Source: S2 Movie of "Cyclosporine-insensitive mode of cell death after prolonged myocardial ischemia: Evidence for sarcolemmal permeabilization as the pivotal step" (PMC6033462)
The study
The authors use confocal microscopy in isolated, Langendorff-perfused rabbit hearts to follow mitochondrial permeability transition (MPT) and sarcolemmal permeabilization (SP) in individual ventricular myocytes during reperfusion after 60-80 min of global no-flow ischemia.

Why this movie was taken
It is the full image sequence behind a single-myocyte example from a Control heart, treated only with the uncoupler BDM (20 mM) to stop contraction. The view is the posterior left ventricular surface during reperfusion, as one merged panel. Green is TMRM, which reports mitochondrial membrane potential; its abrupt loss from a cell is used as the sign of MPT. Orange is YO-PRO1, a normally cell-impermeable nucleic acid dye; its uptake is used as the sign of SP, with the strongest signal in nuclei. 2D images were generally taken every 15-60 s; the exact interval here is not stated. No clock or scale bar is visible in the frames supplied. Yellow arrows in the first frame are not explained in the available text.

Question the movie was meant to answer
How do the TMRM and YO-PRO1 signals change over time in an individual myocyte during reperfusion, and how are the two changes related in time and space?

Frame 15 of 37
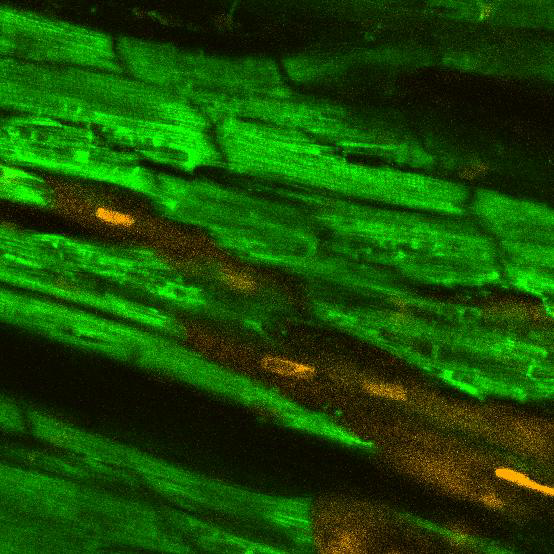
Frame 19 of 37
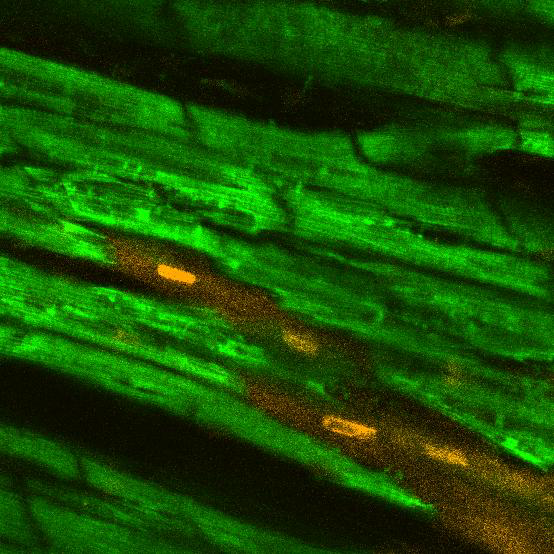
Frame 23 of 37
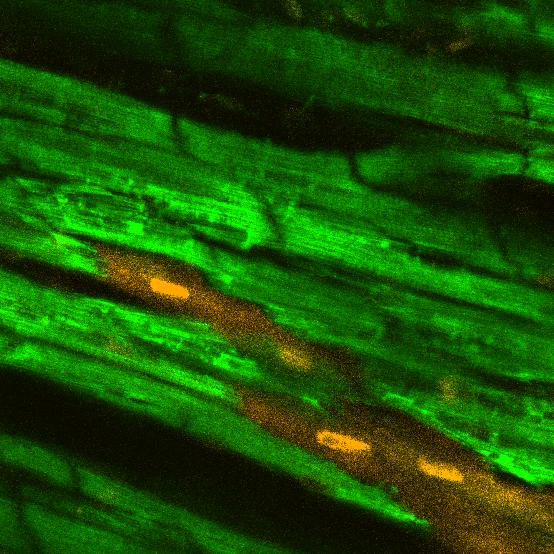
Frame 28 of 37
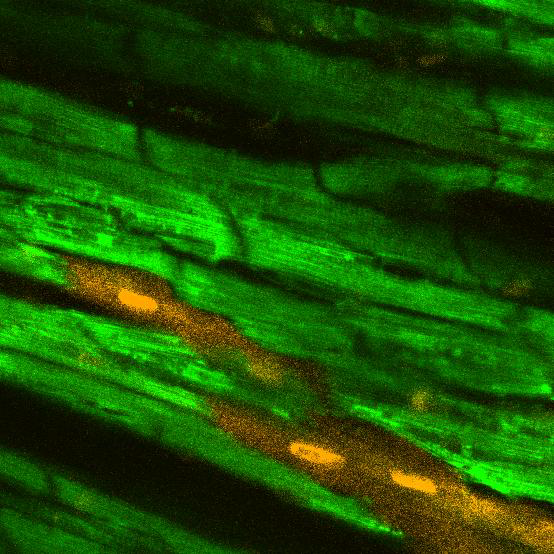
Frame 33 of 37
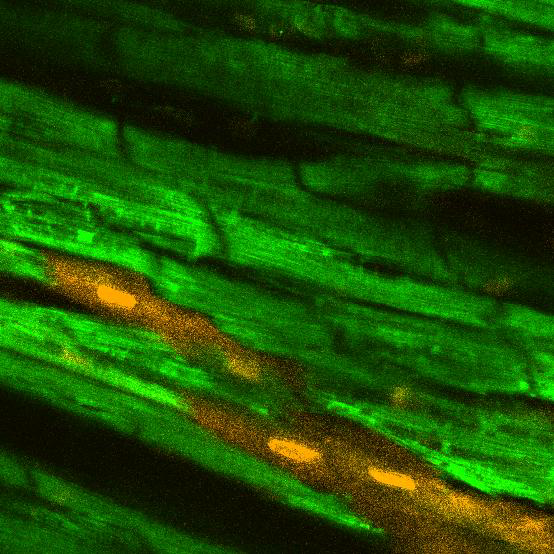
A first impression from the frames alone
Stable block-like mosaic of bright and dim mitochondrial domains inside a dye-free myocyte. Seen: earlier close-ups show fairly even rows here. From frames 12-15 the cell breaks into dim compartments with bright, right-angled rims. One sharply rectangular bright block keeps its place and brightness from about frame 14 to 37. The mosaic neither spreads nor resolves, and YO-PRO1 stays out. Established: mitochondrial clusters in myocytes can depolarize regionally. Inference: this may be partial mitochondrial failure held at sarcomere or Z-line boundaries, a state between healthy and collapsed. Focus did change when it appeared, so it could be a new plane cutting T-tubules, vacuoles or surface folds.

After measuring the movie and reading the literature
Blocky bright heart-cell patches, probably a depth effect
A patchwork of bright and dim areas in one surviving heart-muscle cell is real and stays put for over 20 frames, but it emerges while much of the view is changing, so it is more likely fixed structure coming into the image plane than half-failed mitochondria, although one movie in one dye cannot settle this.

In a rabbit heart reperfused after long ischemia, one surviving myocyte beside a dying one seems to break into bright and dim compartments. The first reader's observation holds in that cell. A square patch rises to about 250 grey levels by frame 14 while the area to its left settles near 135; background is about 15 and dye entry is undetectable. From frame 15 the layout persists: all 22 later frame pairs correlate at 0.967 or more. Constant brightness is less secure, because much of the block is clipped and the area to its right brightens after frame 22. Matching frames to Fig 1 suggests one frame per minute (inferred).

Whether this is partial mitochondrial failure cannot be told. The tests that would decide it, a z-stack and a potential-independent mitochondrial dye, do not exist for this movie, and no onset was caught at a known fixed depth.

I favour a depth effect, at about 60%. The mosaic cell changes fastest between frames 8 and 15, and a separate region on the right changes in the same window (rank correlation 0.85 over 31 pairs). The field also slides by 7-16 pixels per frame in frames 10-17, clefts move and a bright fiducial spot fades. The authors warn that focus could shift at any instant.

Some results go against me. A lower region stayed at 0.964-0.986 through the same window, so the shift was not clearly field-wide. The early tracking dips in a check are confounded by the dying cell. My idea that the dim compartments are nuclei failed: 0 of 6 segmented zones matched a 40 x 12 pixel nucleus. In S7 Fig G, bright blocks and dimmer striated areas share one sharp plane, which depth alone explains poorly.

Similar blocks appear in both control reperfusion movies, clearly in 1 of the 4 other movies opened, and I did not see them in 3 early-ischemia crops. That leaves a real post-ischemic difference at about 25%. Two automatic measures did not respond to the visible onset, so absence elsewhere rests on my eye.

The paper prints the pattern in S7 Fig G without discussing it in the text I read; Fig 1 and S4 Fig follow only dying cells. The nearest published work, PMC9852550, shows mitochondrial clusters losing potential after ischemia in cultured cells, mostly as oscillations. Only the static, sharp-edged geometry remains new, with its cause untested. Interest is low until depth is controlled.

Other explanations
1. Real regional difference in mitochondrial potential or dye load after ischemia: about 25%. For: blocks seen in 2 of 2 control reperfusion movies (S2, S5), not seen in 3 early-ischemia crops; in S7 Fig G the bright blocks share a well-focused plane with dimmer striated areas, which depth does not easily explain; dim zones lie well above background, as partial depolarization could give; the lower region barely changed at onset. Against: neighbouring right-hand texture changes in the same window, and the pattern neither spreads nor recovers in 22 later frame pairs. 2. Vacuoles, swollen T-tubules or surface folds: about 12%. For: blob-like texture on the right, frames 11-15. Against: dim areas are not dark; no extracellular marker. 3. Clipping or compression alone: about 3%. It sharpens the block, but unsaturated dim neighbours hold their place through a 42 x 52 px jump at frame 19.

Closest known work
PMC6033462 (source, opened): similar blocks printed in S7 Fig G, not discussed. PMC9852550 (passages opened), nearest study: after ischemia, mitochondrial clusters within cultured neonatal rat myocytes lose potential regionally, oscillating or occasionally sustained; same idea of subcellular heterogeneity, but not a static block mosaic in whole adult heart. PMC7077512 (passages opened): mitochondrial clusters oscillate in guinea pig myocytes after a laser flash. PMC3433441 (abstract only): two cardiac mitochondrial subpopulations differ biochemically. Left as new: only the fixed, sharp-edged geometry in a surviving cell, cause untested.

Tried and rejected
Nuclear outlines as the explanation: segmented dim zones do not match nucleus size (a first segmentation in a check failed by merging zones). Area-based heterogeneity: no jump at onset in S2 (0.34-0.39); S5 0.41-0.49, S3 0.49-0.62, S1 and S4 0.27-0.33, affected by gaps. Contrast in the mosaic box: 0.53-0.57 in frames 6-8, lowest 0.28 at frame 12, then 0.39 by 18 and 0.41 at 37, early values contaminated by a cleft. Along-fibre step measure: flat across onset (0.029-0.042) and as high in early S1 (0.046-0.060), so it misses the visible case. Seven searches were run; of them 29-32, 38 and 39 returned no report of this pattern by title or abstract (six in total, not seven).

